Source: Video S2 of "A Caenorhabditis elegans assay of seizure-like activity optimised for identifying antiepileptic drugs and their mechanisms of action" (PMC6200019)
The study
The authors place individual young adult worms in small liquid droplets containing the convulsant pentylenetetrazol (PTZ), watch their movement, and adapt this as a test for antiepileptic drugs.

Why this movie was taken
It is an example recording from the development of the liquid assay. If Video S2, the worm is an unc-43 mutant (lacking the kinase CaMKII); if Video S1, an unc-49 mutant (lacking a GABA-A receptor). Either would be in PTZ without antiepileptic drug; the standard exposure was 7 mg/ml for 15 min, but the movie's own dose is not stated. Single panel, one worm, unstained, filmed through a stereomicroscope; no fluorescent marker. Movements were scored over 30 s in the study; this movie's time scale and spatial scale are not given.

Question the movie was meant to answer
How does the worm move during PTZ exposure, and which parts of the body take part?

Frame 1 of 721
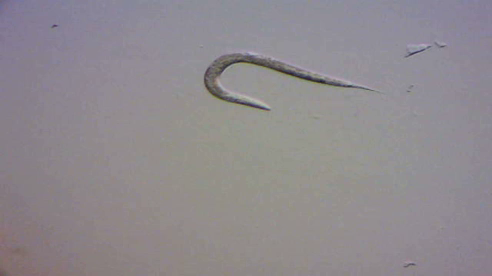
The worm is a single young adult *C. elegans* in liquid, whose body-wall muscles form dorsal and ventral strips pulling against a pressurised, elastic body. In healthy worms, cholinergic motor neurons excite muscle on one side while also driving GABA neurons that relax the opposite side, so bends alternate and, in liquid, travel from head to tail as thrashing. PTZ is thought to block GABA-A-type receptors and tip this balance toward excitation. The mutant already lacks one safeguard: probably CaMKII (UNC-43), which tunes neuronal and muscle excitability, or else the GABA-A receptor UNC-49 itself. In the latter case PTZ would have to act through other targets. The experiment asks whether the circuit still alternates, or contracts muscle abnormally, and where along the body.

At this moment the worm holds one deep bend in its front half, with muscle on the inner side presumably shortened. The blunter, paler end is probably the head, where the pharynx lies ahead of the dark, granular intestine; the long, whip-like end is the tail. The rear half is nearly straight, so the bending is regional here. A normal swimmer can also pass through a C-shaped posture, so one frame cannot separate a swimming stroke from a convulsion.

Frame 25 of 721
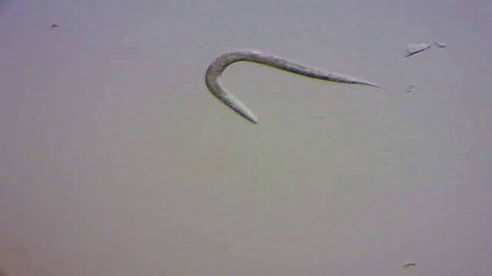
The worm is partly unwinding its front end: the head and neck swing steadily outward as one nearly straight piece, widening the hook, while the body behind the bend holds its shape and the tail barely shifts. The movement therefore comes from the front part of the bend, where muscle on the inner side is probably relaxing. Contraction of the opposing strip or elastic recoil of the cuticle could add to it, and the outline alone cannot separate these.

The bend opens without travelling backward. In a healthy swimmer, curvature would pass down to the tail and the opposite side would then contract; here no opposite bend forms and the rear stays out of the motion. That suggests weak coupling between front and rear motor circuits, or sustained muscle tone behind. The drift is smooth, without a visible jerk, so this stretch shows slow partial release rather than a clear convulsion, though it could still be part of a longer cycle.

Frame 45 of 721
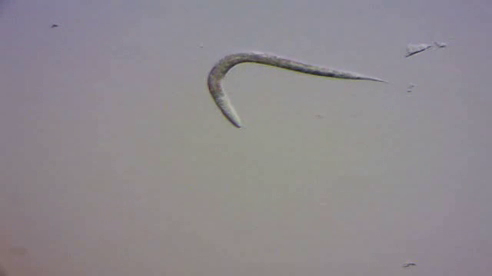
The worm keeps releasing the same bend at a slow, even pace. The head and neck swing further outward without a jerk or reversal, and the hook is now more open than before, though its inner-side muscle probably still holds some tension because the front half stays clearly curved. No counter-bend has started on the opposite side, so the alternation that drives swimming is still absent. If the recording plays near real time, a healthy worm, which thrashes roughly twice a second, would already have reversed its bend.

The tail also moves this time, swinging slightly outward as the rear straightens a little. This need not mean that rear motor neurons are firing: a worm in liquid cannot rotate one arm of its body without the fluid turning the other the opposite way, so much of this may be passive. The slow release fits falling muscle tone or elastic recoil against sustained tone. It does not show a convulsion, and it cannot yet separate a PTZ effect from a sluggish mutant.

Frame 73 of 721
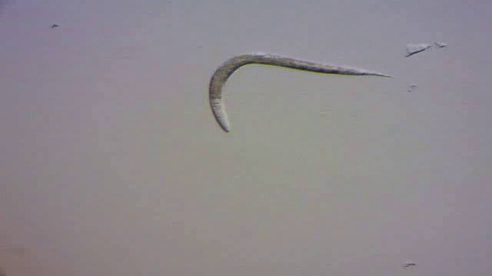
The worm's release of its front bend is slowing toward a held posture. The head and neck keep swinging outward at first, then nearly stop, leaving a broader arc. No counter-bend forms, and by the end the head is no longer straight but curves slightly toward the inner side of the bend. Muscle on that side is probably still active, or being re-excited, in the head and neck, where motor neurons can bend the front independently of the trunk. Purely passive recoil would be expected to keep straightening the body, so the stall favours residual tone, although fluid drag also slows recoil.

The rear stays nearly straight and swings slightly outward, still in keeping with a passive counter-rotation. The boundary between the pale front and the dark granular intestine is now sharper, supporting the pharynx, and hence the head, at this end. A slight roll or changed lighting angle could explain the clearer view. There is still no convulsive jerk.

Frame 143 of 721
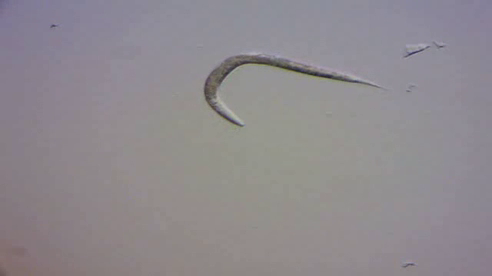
The worm is bending the same way again instead of alternating. After a long, nearly still hold, its head and neck flex back toward the inner side of the old bend, slowly at first and faster toward the end. Elastic recoil would straighten the body, so this needs muscle contraction on the inner side, which supports the earlier suggestion of re-excitation there. The flexion is sharpest in the neck, near the pharynx-intestine boundary, while the trunk keeps its broad curve, so head and neck motor circuits are probably driving it.

The rear half stays almost straight. Its inward swing accompanying the head flexion is probably counter-rotation, although it also drifted inward while the head was nearly still, so weak trunk activity is possible.

In other PTZ work, *unc-49* mutants bob the head rapidly, and these repeated bobs are themselves the convulsions counted over 30 s (PMC8614121); in *dyn-1* mutants they come with a paralysed posterior (PMC7443343). This single flexion could begin such a cycle, but it is slow, no repetition is visible yet, and an ordinary head bend remains possible.

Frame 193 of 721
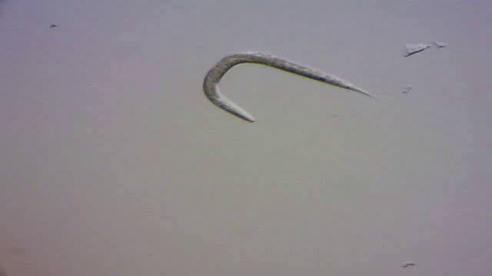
The worm flexes twice toward the same side without alternating. Its head and neck first curl further inward, then ease back slightly, and finally flex again with a sharper angle at the neck. Muscle on the inner side is therefore probably being driven in small pulses on top of a sustained bend. The reversal is less than a body width, so this is only a hint of repeated anterior bobbing.

The trunk now takes part. Midway through, the rear half swings inward in a fairly abrupt step, tightening the main bend, and stays there. Counter-rotation alone would carry the tail outward while the head eased outward, so inner-side muscle near the mid-body has probably contracted. This strengthens the earlier suggestion of trunk activity, although a shift of the whole worm in the fluid could contribute.

The far rear remains nearly straight, and no bend travels backward. Activity thus looks one-sided and mainly anterior, but it is too gentle to call a convulsion.

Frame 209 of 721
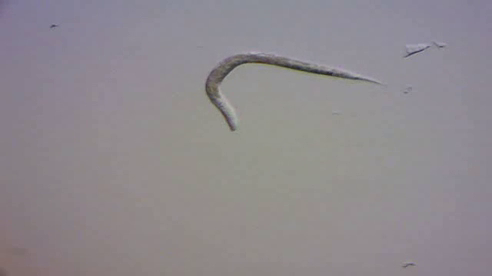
The worm now actively flexes its head the other way, the first sign of opposite-side bending. After a brief hold, the head and neck swing outward with increasing speed, by more than a body width, and the head curls slightly toward the outer side while the trunk stays bent inward. Relaxation or recoil could straighten the head but would not readily curve it past straight, so outer-side head muscle has probably contracted, although a slight roll could exaggerate this.

The main bend also opens, and the rear swings outward as one nearly straight piece, as counter-rotation would predict; relaxation of trunk muscle may add to it. The curvature reverses only in the head and has not visibly spread backward.

Together with the earlier inward flexions, this completes a larger in-and-out head movement, strengthening the case for anterior bobbing. Head motor circuits can evidently still switch sides while the trunk does not follow, but one such swing could still be ordinary head movement.

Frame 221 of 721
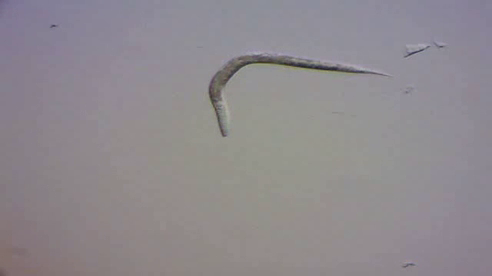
The worm's outward head swing slows, but its small opposite-side bend persists. The head and neck keep moving outward, mostly early in the interval, then come close to a stop. The pharyngeal region looks almost straight by the end, yet a slight outer-side angle remains where it meets the neck. Outer-side head muscle therefore probably keeps some drive, while relaxation of inner-side neck muscle, with some elastic recoil, could account for much of the remaining opening.

The trunk behind the neck stays curved the original way, though its bend is wider, so inner-side muscle there probably keeps some tone. The rear swings outward as one nearly straight piece and slows along with the head, consistent with passive counter-rotation.

The reversal stays confined to the head and has not started to travel backward as a swimming wave would. This is compatible with weak front-to-rear coupling, although a slow wave might simply not have reached the neck yet. The motion is smooth, without a convulsive jerk, and it adds no new cycle to the suspected head bobbing.

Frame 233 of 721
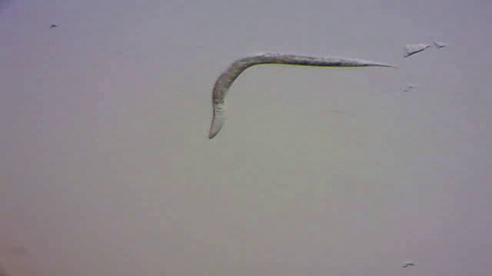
The worm's head deepens its opposite-side bend, which is now clear. The head tip swings outward by about a body width while the neck shifts slightly inward, so the front of the body becomes a shallow S. Recoil of the old bend would carry head and neck outward together. These opposing movements instead point to contraction of outer-side head muscle, while inner-side tone probably still holds the trunk's bend. A slight body roll could exaggerate the curl.

The near stop just before was therefore a pause in one continuing outward phase: the head motor circuit re-engages the same side, much as it earlier gave successive inward flexions.

The counter-bend still ends ahead of the pharynx-intestine boundary, but its rear limit has begun to creep back from the head. The rear swings slightly outward as one nearly straight piece, as counter-rotation would predict. Head muscle can thus switch sides before the trunk does, which fits weak or slow front-to-rear coupling. The movement is gradual, with no convulsive jerk.

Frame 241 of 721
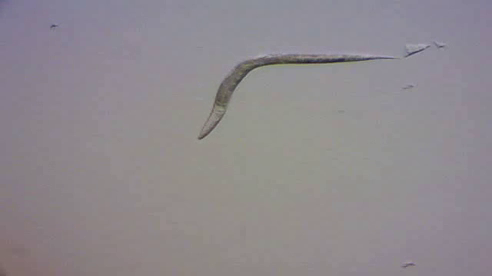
The worm's outward head bend now spreads a little way behind the head, mainly as straightening. The head tip swings outward first and fastest, increasing its curl. The neck and front trunk then straighten behind it and the curl softens, so the front becomes almost one slanting line with only a trace of the S. Outer-side head muscle was probably still active early on. Behind it, falling inner-side tone, perhaps with some outer-side contraction, could have opened the neck. This sequence is the first hint of head-to-neck propagation, so front-to-rear coupling may be weak rather than absent.

The spread stops short: the mid-body keeps its original bend, and no opposite bend forms in the trunk. The rear swings outward by roughly a body width as one straight piece, which fits counter-rotation, though relaxing mid-body muscle would open the main bend in the same way. The movement is smooth, with neither a convulsive jerk nor a completed swimming stroke.

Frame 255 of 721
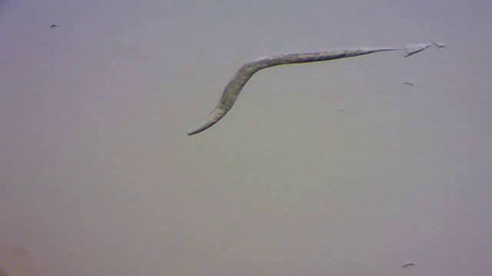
The worm drives its head outward again, turning the nearly straight front into its clearest S so far. After a brief hold, the head tip swings outward by close to a body width, then slows. The curve is centred near the pharynx-intestine boundary and appears to reach slightly into the front trunk, so outer-side muscle in the head and neck has probably contracted once more. This repeats the stop-and-start outward drive seen earlier, and modestly supports limited head-to-neck spread.

The original trunk bend persists. While the head goes one way, the front trunk and rear turn slightly together in the opposite sense, with little change in the angle between them. This fits passive counter-rotation of a trunk holding its shape better than relaxation of mid-body muscle, at least for this interval. Head circuits thus keep bending the front against residual trunk tone, without a convulsive jerk or a wave that reaches the rear.

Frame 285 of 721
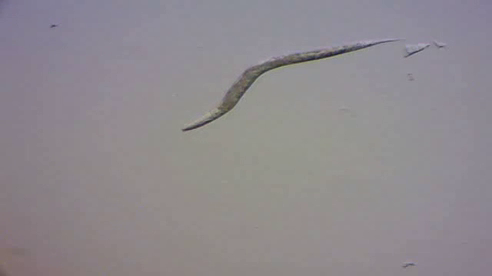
The worm's trunk is now starting to let go of its original bend while the head keeps its counter-bend. The rear swings outward as one nearly straight piece, fastest midway through the interval and slowly afterward. The front trunk hardly turns, so the angle at mid-body widens. Counter-rotation alone would turn the whole trunk with little change in that angle, as in the previous interval. Inner-side mid-body muscle has therefore probably lost tone, perhaps helped by elastic recoil or weak outer-side contraction.

The head flexes further outward, eases back a little, then bends out again with its curve centred near the pharynx-intestine boundary. These changes are only a fraction of a body width, so they are at most a hint of repeated pulses in outer-side head muscle.

Because the mid-body loosens after the head has switched sides, a weak signal could be reaching the trunk, although independent relaxation would look the same. The trunk has not reversed, and there is still no convulsive jerk.

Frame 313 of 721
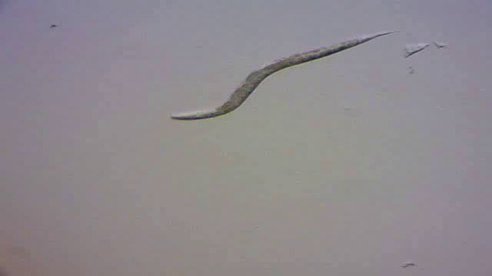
The worm passes its counter-bend backward from the head into the front trunk while the trunk lets go of more of the original bend, so the two opposing curves of the S now look nearly equal. After a brief hold, the head is carried outward by about a body width, speeding up late. The head itself straightens during this swing. The curve that moves it now centres just behind the pharynx-intestine boundary, and its rear limit shifts from about a quarter to about a third of body length. Outer-side activity is therefore probably falling in head muscle while it rises in neck and front-trunk muscle.

The front trunk turns with the head, while the rear swings outward in the opposite rotational sense. The mid-body bend therefore opens from both sides. Fluid counter-rotation can turn the rear but cannot by itself explain that shape change, so inner-side tone is probably falling, or outer-side muscle is joining in.

A bend that starts in the head and then appears behind it is what tailward propagation would look like, so front-to-rear coupling is slow rather than absent. The mid-body has not reversed, the rear stays almost straight, and there is no convulsive jerk.

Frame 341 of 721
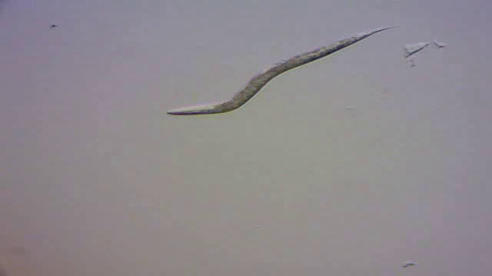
The worm's counter-bend keeps travelling slowly tailward through the front trunk. The head changes little in position, but it has straightened and may already curve slightly inward. The counter-bend now sits clearly behind the pharynx-intestine boundary, about a quarter of the way along the body, so outer-side activity is probably passing from neck to trunk muscle. The shift in this interval is only about a body width, but it continues the earlier passage from head to neck in the same direction, which elastic unbending in place would not produce. A slight roll could still alter the apparent curvature of the head.

The original mid-body bend becomes broader and shallower as the counter-bend approaches, as would happen if inner-side muscle at its front edge is relaxing. The rear turns a few degrees further outward as one nearly straight piece. Head and rear turn in opposite senses, so counter-rotation may contribute, but the shallower mid-body bend again suggests falling inner-side tone.

This supports slow front-to-rear coupling within the front of the body. The change is gradual, with no repeated head bob or convulsive jerk.

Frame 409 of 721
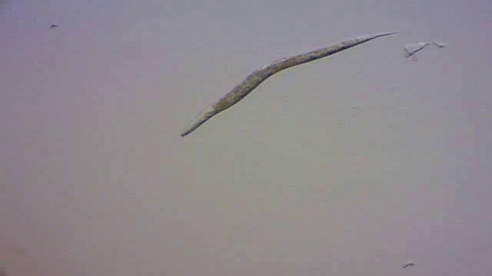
The worm's counter-bend reaches its furthest point and dies there, while the head reverses and swings back toward the inner side of the old bend. Early in the interval, with the head barely moving, the counter-bend creeps a little further back into the front trunk. It then fades in place, without passing about 40% of body length. The wave thus travels through the front of the worm and stops before the mid-body, so outer-side drive is probably not handed on to the motor neurons and muscle beyond.

The head then swings inward by nearly two body widths, faster toward the end, leaving the pharyngeal region almost in line with the front trunk. Outer-side head and neck muscle has probably relaxed. Elastic recoil would usually be fastest at the start, so the late acceleration suggests inner-side contraction too, although a gradual loss of outer-side tone could mimic it and the head has not yet clearly curled inward.

The trunk behind the counter-bend and the rear turn together a few degrees in the opposite sense, with little change at the mid-body bend, as expected from counter-rotation of a trunk holding its shape. This return stroke extends the slow head oscillation over a mid-body that does not reverse, without a jerk.

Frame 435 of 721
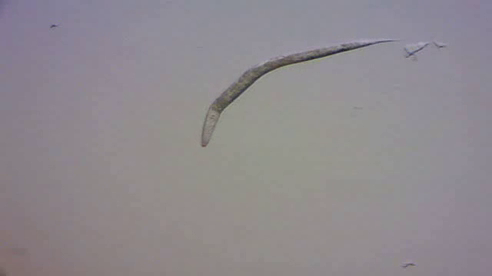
The worm now actively flexes its head toward the inner side of the original trunk bend, settling the previous note's uncertainty in favour of inner-side contraction. The head curls well past straight, moving by more than a body width, with a brief slowdown before a final flexion. Recoil alone would stop near straight, so inner-side head and neck muscle has probably shortened. The curve is sharpest at the pharynx-intestine boundary, although the head also looks broader, so a roll or tilt may exaggerate it.

The mid-body bend tightens too. The rear turns inward while the front trunk turns the opposite way, most clearly late. Counter-rotation could turn the rear but would not by itself close that angle, so inner-side trunk muscle is probably regaining tone.

With the earlier inward flexion and long outward phase, this makes one slow, irregular head cycle, strengthening the case for anterior bobbing. The trunk regains its old bend without ever reversing, and there is no convulsive jerk.

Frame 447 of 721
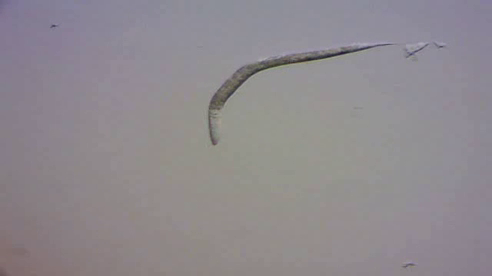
The worm now contracts along most of its front half on the same side, so the head flexion of the last interval has become a deeper one-sided bend. The head keeps curling inward by about a body width at a steady pace, and the neck angle sharpens near the pharynx-intestine boundary. Inner-side head and neck muscle is therefore probably still being driven.

The front trunk now turns inward with the head, while the rear swings slightly inward too, closing the mid-body angle from both sides. Fluid drag can share that rotation between the two arms but cannot create the bend, so inner-side trunk muscle is probably still shortening. This strengthens the case for renewed trunk activity. The head's inner edge has faded, so some roll or tilt may alter the apparent neck angle.

Trunk closure following head flexion fits weak front-to-rear coupling, but the mid-body bend deepens roughly in place instead of travelling tailward, and the far rear stays almost straight. The contraction is smooth, without a jerk.

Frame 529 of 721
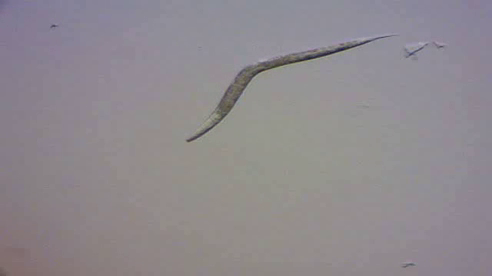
The worm switches its head to the outer side for a second time, so the slow head oscillation now visibly repeats. For most of the interval it holds the head nearly still while the neck straightens and the front trunk turns inward, deepening the mid-body bend. Inner-side neck muscle is therefore probably relaxing while trunk muscle on the same side still shortens. This shift of curvature from neck to trunk supports slow, weak front-to-rear coupling, and suggests the one-sided bend of the last note was not simply fixed in place.

The head then swings outward by more than two body widths in the last third of the interval, curling past straight before the counter-bend reaches the front trunk, so outer-side head muscle has probably contracted. As this happens, the mid-body bend reopens a little and the rear swings outward, through lower inner-side tone plus counter-rotation.

Repeated switching over an unreversed trunk strengthens the case for anterior bobbing, but the irregular rhythm and late, smooth swing do not amount to a convulsive jerk.

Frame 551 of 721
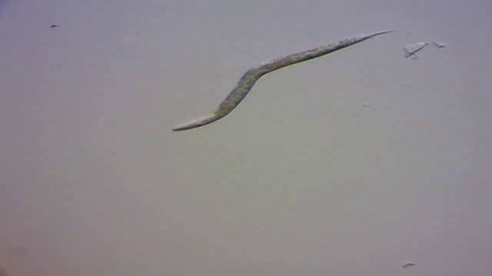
The worm carries its second outward head switch through into a full S, with the counter-bend growing and moving backward while the old trunk bend loosens. The head moves outward with small changes of pace, covering a little over a body width in all. The counter-bend's centre passes from the head to the pharynx-intestine boundary, and its rear limit from about a quarter to a third of body length. Outer-side activity is therefore probably passing from head muscle to neck and front-trunk muscle; recoil would not increase a bend beyond straight.

The front trunk follows outward by less than the head, and the rear also swings slightly outward as one nearly straight piece. Counter-rotation may move the rear, but the mid-body angle opens, so inner-side tone has probably fallen or outer-side muscle has joined in.

The first outward phase also sent its counter-bend tailward through the same stretch, and this second passage is faster. The repeat makes a slow head-to-front-trunk wave more convincing than chance relaxation. Even so, the mid-body has not reversed, no bend has reached the tail, and there is no convulsive jerk.

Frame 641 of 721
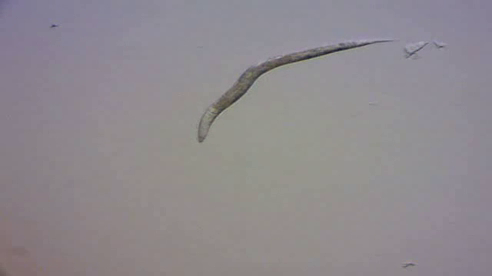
The worm's rear now moves on its own for once: early in the interval the last third flexes abruptly toward the inner side, carrying the tail tip by about a body width within roughly ten frames, then eases back over the next twenty. The head is almost still and the rear itself becomes curved, so counter-rotation of a rigid rear cannot explain it. Inner-side muscle in the posterior has probably contracted. It is the quickest rear movement so far and could be a posterior twitch, but it is single and small, so it is weak evidence for a convulsion.

Meanwhile the counter-bend creeps from the pharynx-intestine boundary into the front trunk and again stops short of about 40% of body length. The head straightens slowly, and late in the interval it swings quickly inward by nearly two body widths, curling past straight. Inner-side head muscle has therefore probably contracted, although the broader, clearer head suggests a roll or tilt that may exaggerate the curl. A faint counter-bend remains behind the newly flexed head, as a short tailward wave would leave.

The mid-body bend loosens, then tightens late, without reversing. This completes a second slow, irregular head cycle.

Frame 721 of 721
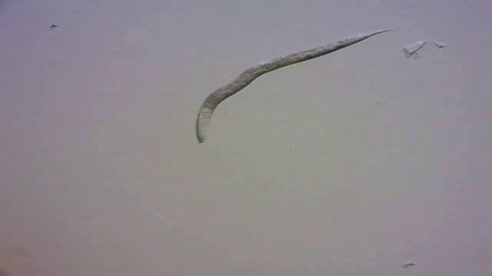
The worm keeps its head biased toward the inner side and bobs it within that posture. The head flexes further inward, eases out slowly by nearly a body width, then flexes in again late and curls more. Inner-side head muscle has probably been driven twice, with partial relaxation between.

The inner-side bend now reaches from the pharynx into the front of the intestine, with a shallow counter-bend behind it, while the old mid-body bend flattens. The front trunk and rear turn in opposite senses, as counter-rotation predicts, but the flattening also needs lower inner-side tone or outer-side activity. The new inward bend is following the counter-bend backward, which again fits a slow wave confined to the front. The tail loses its slight inward curve, perhaps through weak rear activity or a roll.

Overall, the movie shows slow, irregular head bobs that send shallow bends into the front 40% of the body and no further, plus one brief tail flexion, and never a full swimming wave. Rapid repetitive head bobbing is what counts as convulsion in this kind of assay (PMC8614121), and these bobs look too slow and irregular to match it clearly. Without an untreated worm, PTZ and mutant effects cannot be separated.

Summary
The worm moves when cholinergic motor neurons contract muscle on one side while GABA neurons relax the other, against an elastic, pressurised body. In healthy swimmers, the bends alternate and travel to the tail. PTZ is thought to weaken GABA inhibition, in a mutant already prone to overexcitation.

Here the worm began with a deep one-sided bend in its front half (frame 1). It partly released this slowly, then flexed its head and neck inward again by frame 193. From about frame 200 the head switched to the opposite side, and this counter-bend crept backward through neck and front trunk until about 370, then faded. The head returned inward (409–447), went outward again from about 501, sending a second counter-bend backward, and came back by 641, bobbing inward to frame 721. The tail flexed inward once, abruptly, at about 555–565. The mid-body bend loosened and tightened with each cycle but never reversed. Head muscles therefore probably kept switching sides while the trunk followed late and only in front. One head cycle took about 300 frames; if the clip is the study's 30 s scoring window, as its length at 24 frames per second would suggest, that is about 12 s, but this is inferred.

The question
The movie answers partly. The worm makes slow, irregular head bobs, inward at 193, outward at 255, inward at 447, outward at 529–551 and inward at 641–721. Each outward bob becomes a bend that moves tailward and dies at about 35–40% of body length. The mid-body changes how tightly it bends without alternating. The rear mostly stays nearly straight and swings as one piece, probably by fluid counter-rotation, except for an inward step near 175, when the mid-body bend also tightened, and the tail flexion near 560. No full swimming wave appears. In closely related work, rapid repetitive head bobbing is itself the PTZ convulsion that is counted, seen in most *unc-49* worms and not in wild type (PMC8614121). The anterior pattern here resembles that, but the pace looks too slow to call it rapid bobbing. The movie cannot show whether PTZ or the mutation causes it, because it has no untreated or wild-type worm and no known dose.

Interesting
1. Both counter-bends start in the head, travel tailward and stop before the mid-body (201–391 and 501–627). Ventral-cord B-type motor neurons normally sense bending ahead and bend the body the same way behind, and posterior circuits can oscillate even when the front is paralysed (PMC5780042). Both routes may be failing here. Confidence is good that the bends travel and stop, low for the cause. Imaging motor neuron and muscle calcium along the body, with and without PTZ, would test it.

2. The mid-body bend falls from about 55 degrees at frame 1 to about 20 at 341, tightens to about 35 near 500, and is about 20 again at 721. It follows the head cycle, so a steady loss of tone through fatigue or drug effect is only possible, not shown. Following worms from before PTZ through washout, and testing muscle directly with levamisole, could separate nerve from muscle.

3. The tail flexes inward while the head is nearly still (555–565). This may be a posterior twitch released by weakened inhibition, or ordinary tail movement. Confidence is low, because it happens once. Counting such flexions in many timed recordings, with and without PTZ, would test it.

4. The head often holds still, then swings quickly (late in 409–435, 447–529 and 551–641). Head motor circuits may build up drive before switching sides, perhaps helped by disinhibition. Confidence is low, because this is one worm. Optogenetic silencing of head motor neurons would test it.

